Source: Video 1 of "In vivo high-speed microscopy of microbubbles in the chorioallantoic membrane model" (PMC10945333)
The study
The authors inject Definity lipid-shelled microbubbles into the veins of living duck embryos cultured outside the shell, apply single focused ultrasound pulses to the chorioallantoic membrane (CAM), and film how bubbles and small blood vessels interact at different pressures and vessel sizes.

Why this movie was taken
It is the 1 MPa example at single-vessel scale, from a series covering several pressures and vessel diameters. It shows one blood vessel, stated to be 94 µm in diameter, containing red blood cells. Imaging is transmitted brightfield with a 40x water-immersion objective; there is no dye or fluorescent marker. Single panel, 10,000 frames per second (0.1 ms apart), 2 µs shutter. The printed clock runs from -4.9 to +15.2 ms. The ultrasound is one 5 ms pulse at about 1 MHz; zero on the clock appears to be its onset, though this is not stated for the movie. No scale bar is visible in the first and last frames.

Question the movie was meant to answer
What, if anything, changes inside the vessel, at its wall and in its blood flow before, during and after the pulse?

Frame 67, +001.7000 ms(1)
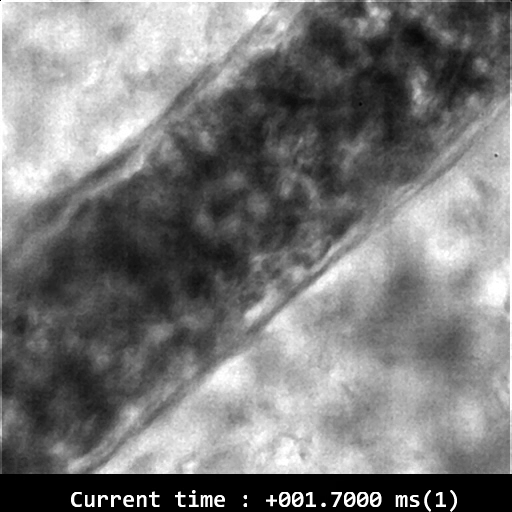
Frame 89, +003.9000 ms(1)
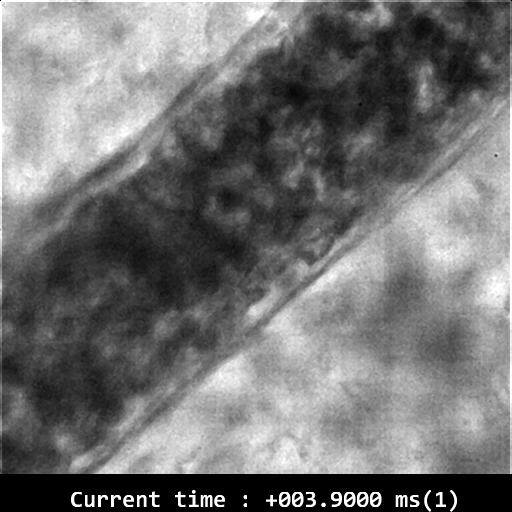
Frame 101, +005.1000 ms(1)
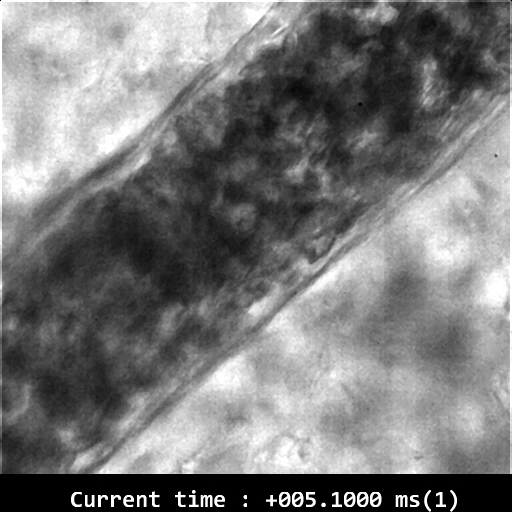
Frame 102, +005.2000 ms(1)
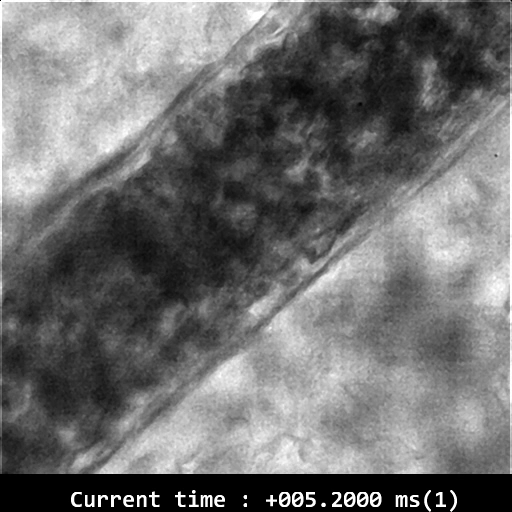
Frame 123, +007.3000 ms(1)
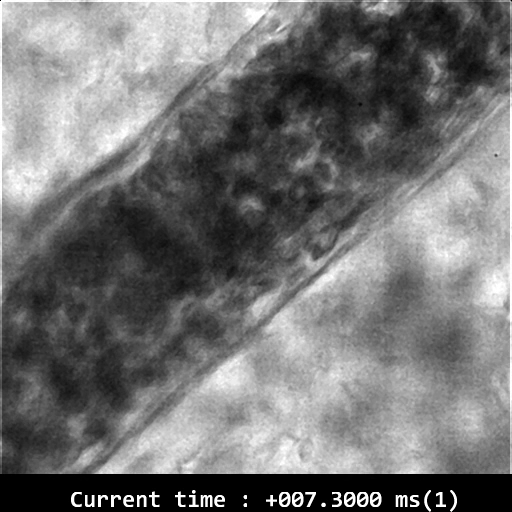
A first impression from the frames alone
One wall keeps a local 2 to 3 µm outward offset and its pale strip ends abruptly at the site. Seen: the lower wall returns almost fully, but the upper bend stays shallower to the end. A bright inner strip remains upstream, while just downstream the parallel strands visible before onset are replaced by mottled lumen-like texture up to the outer wall line. The offset survives the sharpening at 5.0 ms. Inference: possible viscoelastic creep, stretched or detached endothelium, loss of the plasma layer, or red cells pressed into the inner wall. This is the best visible candidate for injury, but no break is seen.

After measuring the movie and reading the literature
Vessel wall stays bulged after a bubble
In one small embryonic blood vessel, the stretch of wall beside a single ultrasound-driven bubble stayed pushed outward by about 3 micrometres for the 15 milliseconds filmed, while the opposite wall and the wall downstream sprang back to within a micrometre.

This report rests on one bubble event in one vessel. No sham pulse, second 1 MPa vessel, longer record, focal stack, membrane label or leak tracer is available, so cause, permanence and injury are untested.

A bubble appears beside the upper wall of this 94 µm duck-embryo vessel as the clock reaches zero (frame 50), where the wall bends inward. I measured the outer wall edge along its normals by two methods and compared the site with its flanks and the opposite wall.

The offset is real. At frame 51 the whole vessel swings toward the upper left and the site is 6.75 µm out. Within half a millisecond the lower wall and the downstream upper wall are within 0.3 µm of baseline, while the site is still 3.0 µm out. Relative to its flanks it holds at 2.7-3.3 µm to the end, against a baseline scatter of about 0.1 µm. The diameter there is up about 3.5%. Background drift is at most 0.43 µm and in the opposite direction. The wall sharpens when the pulse ends but does not move back, so blur and steady acoustic push do not explain it. Two limits apply: the upstream flank ends 1.75 µm out, and the further growth to 4.1 µm at the site is no faster than drift already present before the pulse.

The strip statement is only partly right. The bright strip already ended here before the pulse. What changed is the fainter stranded layer just downstream, which darkened by 21-27%. At 4-6 µm depth its temporal variation doubled there and not in its neighbours. Other results count against a simple lost layer: closer to the wall, texture was already moving before the pulse, and deeper in, variation rose in neighbouring zones too. Red cells moving into a paler layer is enough to explain it.

My preferred explanation is that bubble expansion pushed out a bend and that wall and tissue bed took a slow or permanent set. Local tilt and endothelial damage remain possible; I saw no break or leak.

A leak-free residual bulge appeared in 0 of 5 other movies, all at higher pressure. Video 5 keeps a bulge with leakage, but its background and opposite wall moved too, so it is weak support. The rest show rupture, clot, constriction or too little magnification.

The paper pools sustained dilation at one second, about 1% for this size and pressure, marks no deformation in Figure 2A and calls boundary interaction minimal. The nearest other paper opened, in gel, sees near-complete recovery in 1-2 ms; one on vessel relaxation could not be opened. What is left as new is a time course in one vessel.

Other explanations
1. Red cells occupying a formerly paler near-wall layer, undamaged wall: about 12% for the offset, about 55% for the pale-strip change alone. For: new texture moves with the flow. Against: does not by itself move the outer edge 3 µm.

2. Endothelial stretch, thinning or detachment: about 10% as main cause; may coexist. For: loss of stranded texture and darker texture near the wall. Against: pre-pulse motion nearer the wall than the still layer, no flap, no break, no leak by eye, no label.

3. Local roll or tilt of the vessel changing the projection: about 10%. For: the whole vessel swung up-left by 2-3 µm at frame 51 and the upstream flank stayed out. Against: late site profile correlations of 0.94-0.99, sharpness restored, downstream wall returns. A focal stack would be needed to exclude it.

4. Drift, compression or defocus: under 2% for the step. Background motion is at most 0.43 µm and opposite in direction; keyframe flickers are brief; the offset survives the focus change.

5. Pulsatile or flow-driven widening: about 1% for the step. It, or slow drift, may well explain the late 1 µm growth, which matches the pre-pulse slope.

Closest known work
Nearest opened: PMC10945333 (the source). Same: bubble-induced asymmetric deformation and sustained dilation, pooled over many vessels. It also cites ex vivo mesentery work with endothelial damage and detachment without rupture. Left as new: only the millisecond time course and local shape of the non-recovered offset in this one vessel, which the paper calls minimally affected.

PMC7605868 (opened by keyword): one microbubble at 1 MHz, 0.6-1.0 MPa, 10 ms pulse indents a hydrogel channel by several µm, relaxing over 1-2 ms; a small residual is said to be possibly slight plastic deformation. Same: residual as a possibility. Differs: gel without cells or blood, nearly complete recovery.

PMC11798480 (opened by keyword): bubbles in brain-slice vessels; no residual offset in the passages returned.

PMC3487921 (microvessel relaxation timescales, seen as a citation): not readable, so a relevant comparison is missing.

Searches 22-24, 31, 32, 36, 38 returned no title or abstract on a residual wall offset over milliseconds in a blood-filled vessel; older mesentery papers seem not to be in this collection.

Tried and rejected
Rejected: that the bright strip's abrupt end is new (it was there before the pulse); that the late outward growth is continuing creep (same slope as before the pulse, shared by the upstream flank); that Video 5 shows clean remote-wall recovery (background moved with it); defocus, sustained radiation force, drift and compression as causes of the step. Failed measurements: correlation tracking in frames 50-51; some lower-wall columns with late correlations from -0.4 to 0.84, where the edge median was used instead; lower-wall temporal-SD maps, too noisy to show a boundary. Not done: resampling of texture speeds, wall tracking in Videos 2, 3, 4 and 6, a quantitative leak search outside the wall.

